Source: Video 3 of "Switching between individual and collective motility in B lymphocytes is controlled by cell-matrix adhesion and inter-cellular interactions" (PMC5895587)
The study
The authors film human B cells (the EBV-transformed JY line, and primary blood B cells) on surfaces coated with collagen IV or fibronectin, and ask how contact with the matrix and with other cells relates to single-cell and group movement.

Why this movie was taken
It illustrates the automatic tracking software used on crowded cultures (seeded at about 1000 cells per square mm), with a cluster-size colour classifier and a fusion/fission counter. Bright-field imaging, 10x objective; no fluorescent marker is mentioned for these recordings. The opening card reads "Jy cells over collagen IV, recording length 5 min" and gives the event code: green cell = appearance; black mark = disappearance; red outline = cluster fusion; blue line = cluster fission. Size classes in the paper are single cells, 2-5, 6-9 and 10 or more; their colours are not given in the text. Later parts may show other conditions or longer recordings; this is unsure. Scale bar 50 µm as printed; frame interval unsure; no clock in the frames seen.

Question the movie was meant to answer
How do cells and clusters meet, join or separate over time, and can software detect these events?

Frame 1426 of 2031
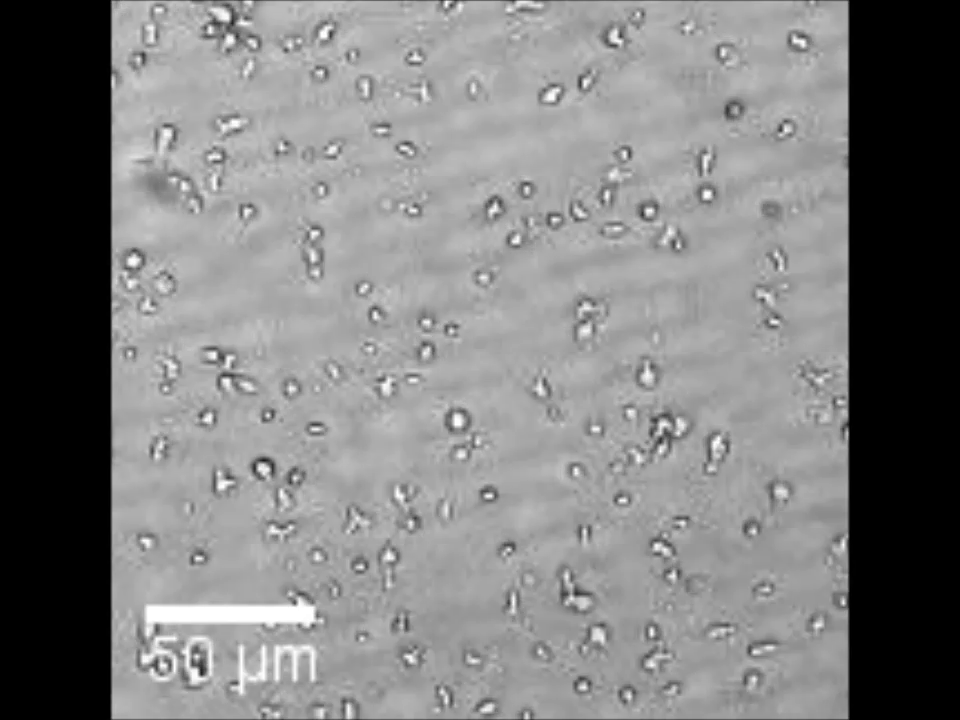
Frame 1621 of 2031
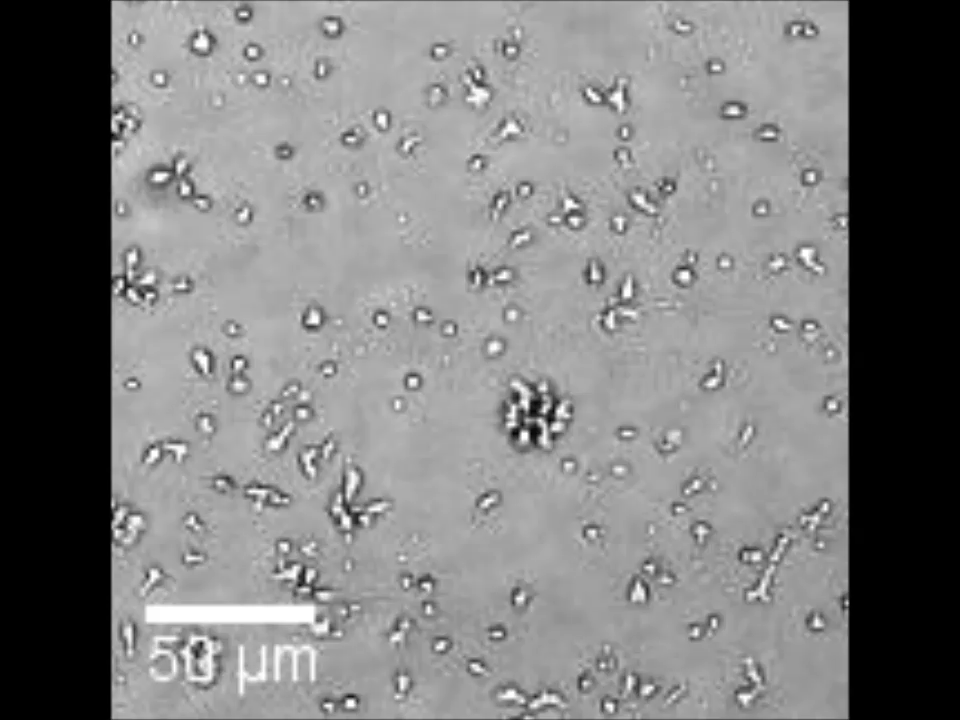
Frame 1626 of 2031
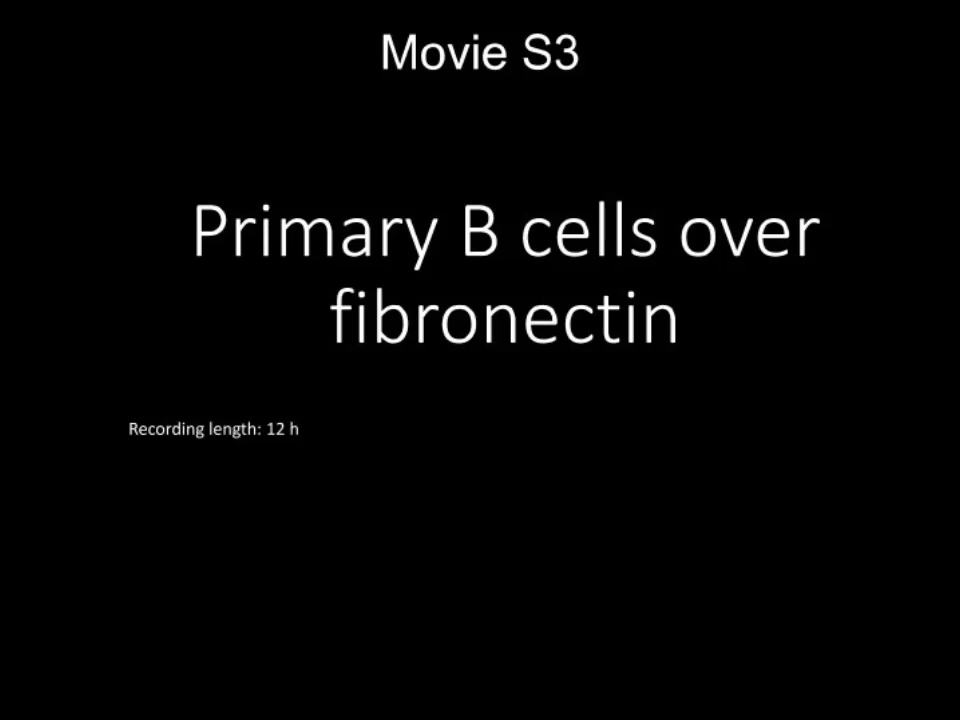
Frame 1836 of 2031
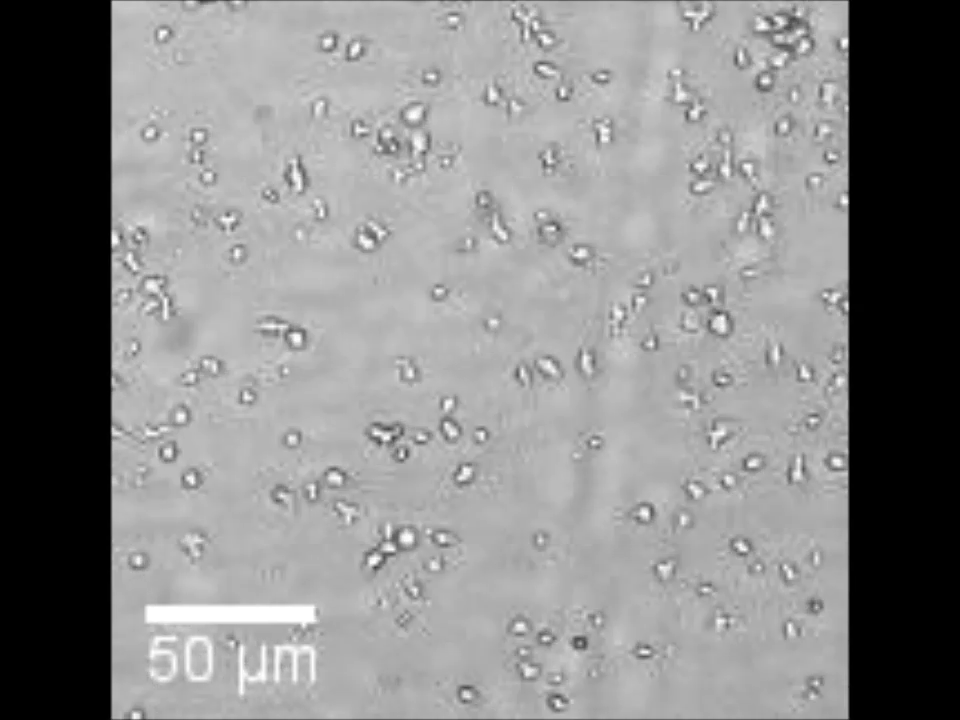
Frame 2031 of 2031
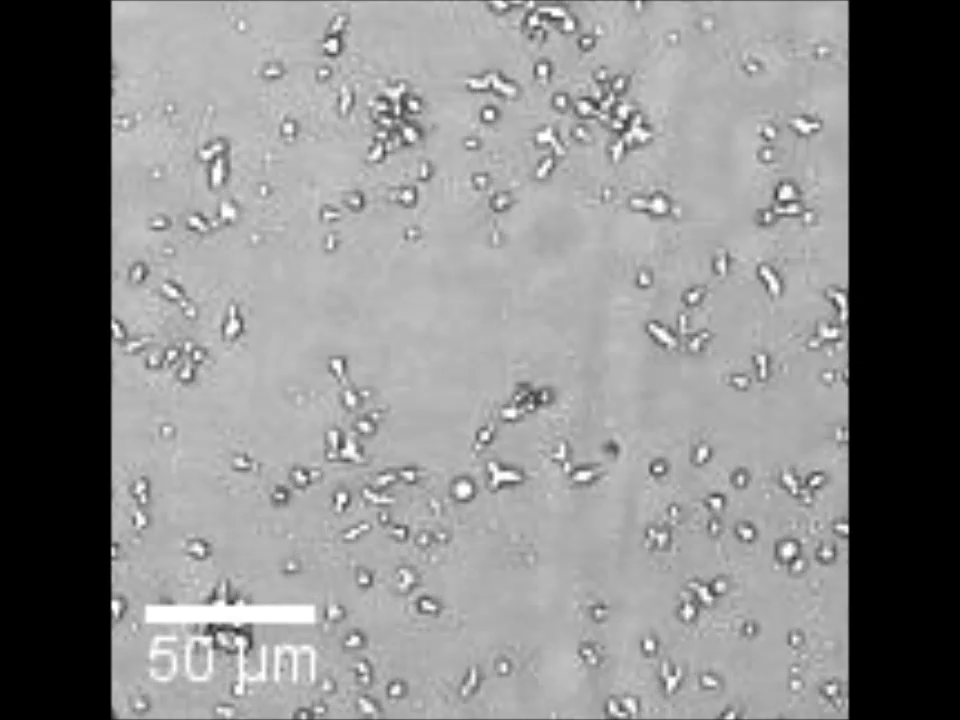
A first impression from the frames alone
A fixed site where a B-cell group repeatedly spreads and re-forms. Seen: a group occupies nearly the same place at 1836, 1857, 1915, 1973 and 2031, alternating between loose and compact, while another cluster in the same field travels about 100 µm. Inference: a locally dense patch of fibronectin, a few anchored or dying cells that others stick to, or a local secreted attractant could make the site recur. If members exchange while the site stays, the site, and not the group, is the stable object.

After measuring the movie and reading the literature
Some B-cell clusters stay put for hours
One cluster of about seven blood B cells on fibronectin keeps its place and reshapes without visibly breaking up through nearly the whole film, but smaller groups on collagen IV in the same movie stay put as well, so this is probably ordinary rather than a special site.

The first reader saw a B-cell group on fibronectin returning to one place. The place is real, for one cluster in one field; the returning is not seen. The check that most limits it is that groups on collagen IV stay put too.

In the fibronectin section one spot is filled above 30% in 49 of 50 decoded frames, with mean coverage 0.60 against 0.33 for the next-best spot. The stage drifts by a pixel at most and frames are not repeated. The cluster links into one track of 48-49 frames under six settings, never more than 12.2 µm from its start. Over matched 8-frame windows none of 21 other tracks in the field is as confined. It assembles in the first frames, then holds about 6-9 cell-equivalents, rising to about 10 near the end. Its arms extend and retract. A break between decoded frames cannot be excluded.

On collagen IV, however, five tracks of at least 28 frames are equally tight, though of smaller groups, one beside a smudge. A special fibronectin site is therefore not needed. Neither other movie opened gave a fair test.

Why does it stay? A template of the core from frames 1929-1973 matches held-out later frames in 19 of 23 for one patch but only 13 of 23 for a second, and none of the first 15 frames for either. So part of the core is often still later on, while the early group is held without it. Still spots elsewhere do not consistently gather neighbours: 6 of 18 exceed the field mean. I favour an ordinary cluster held by some slow members (about 65%). A coating patch, attractant or dying cell is untested, as are member turnover and cause. The reading that clustering came before arrest rests on one cluster and stays at 0.08.

The source paper plots what appears to be this field at 0 and 12 h in Fig. S3D, with a group at the same position both times, without comment. It also reports that larger JY clusters diffuse less on fibronectin and that primary groups there gain no chemotactic advantage. In CLL cultures groups were transient; T-cell swarming is target-driven. What remains as new is small: a continuous account of one cluster that holds its place. Faster sampling, labelled single cells and a dead-cell stain would be needed to say more.

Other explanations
1. Local coating patch or defect with exchanging members (about 12%). For: place held in the first 15 frames without the later core. Against: size roughly constant; later core pattern recurs; fixed groups also on collagen IV. Coating not imaged; untested.
2. Secreted attractant or dying pioneer (about 5%). For: small dark objects near (279,143) at 1833-1837. Against: that pattern is lost after 1841; no consistent crowding at still spots. Inflow and death untested.
3. Only the slow end of ordinary cluster motion, with no anchor (about 15%). For: paper reports lower diffusion of larger JY clusters on fibronectin; cluster selected as the most persistent. Against: 0 of 21 other tracks in the field as confined over 8 frames, though those tracks are linked imperfectly.
4. Drift, repeated frames or fixed dirt explains it (about 3%): against; the objects reshape and move.

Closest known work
Nearest, PMC5895587 (source, opened): same field at 0 and 12 h, and reduced diffusion of large clusters on fibronectin. Left as new: only the continuous description of one cluster holding its place, with a partly still core in later frames.
PMC3995717 (opened, passages): CLL B-cell groups under time-lapse are transient and separate after short times; differs in cells, density and outcome.
PMC7669268 (opened, passages): T cells swarm to targets by CCL3/CCL4; a fixed gathering point, but target-driven.
PMC8298094 and PMC6143661: seen only as search results, not opened (neutrophil swarms around a pioneer cell; LFA-1/ICAM-1 T-cell aggregates in tumours).

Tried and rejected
Drift and repeated frames. Chance overlap. One core present from the start: not detected (0 of 15). 'Still cells gather neighbours': not consistent, 6 of 18 above the field mean; my first report quoted only three low cases. 'Core in 0.6-0.95 throughout' was too strong and is replaced by held-out counts. 'Others at most 8 frames' depended on linking settings. Uniqueness to fibronectin: rejected by a check. JY results of a check used a wrong cell size and are discarded; a check gave no clean replicate. Turnover could not be counted.

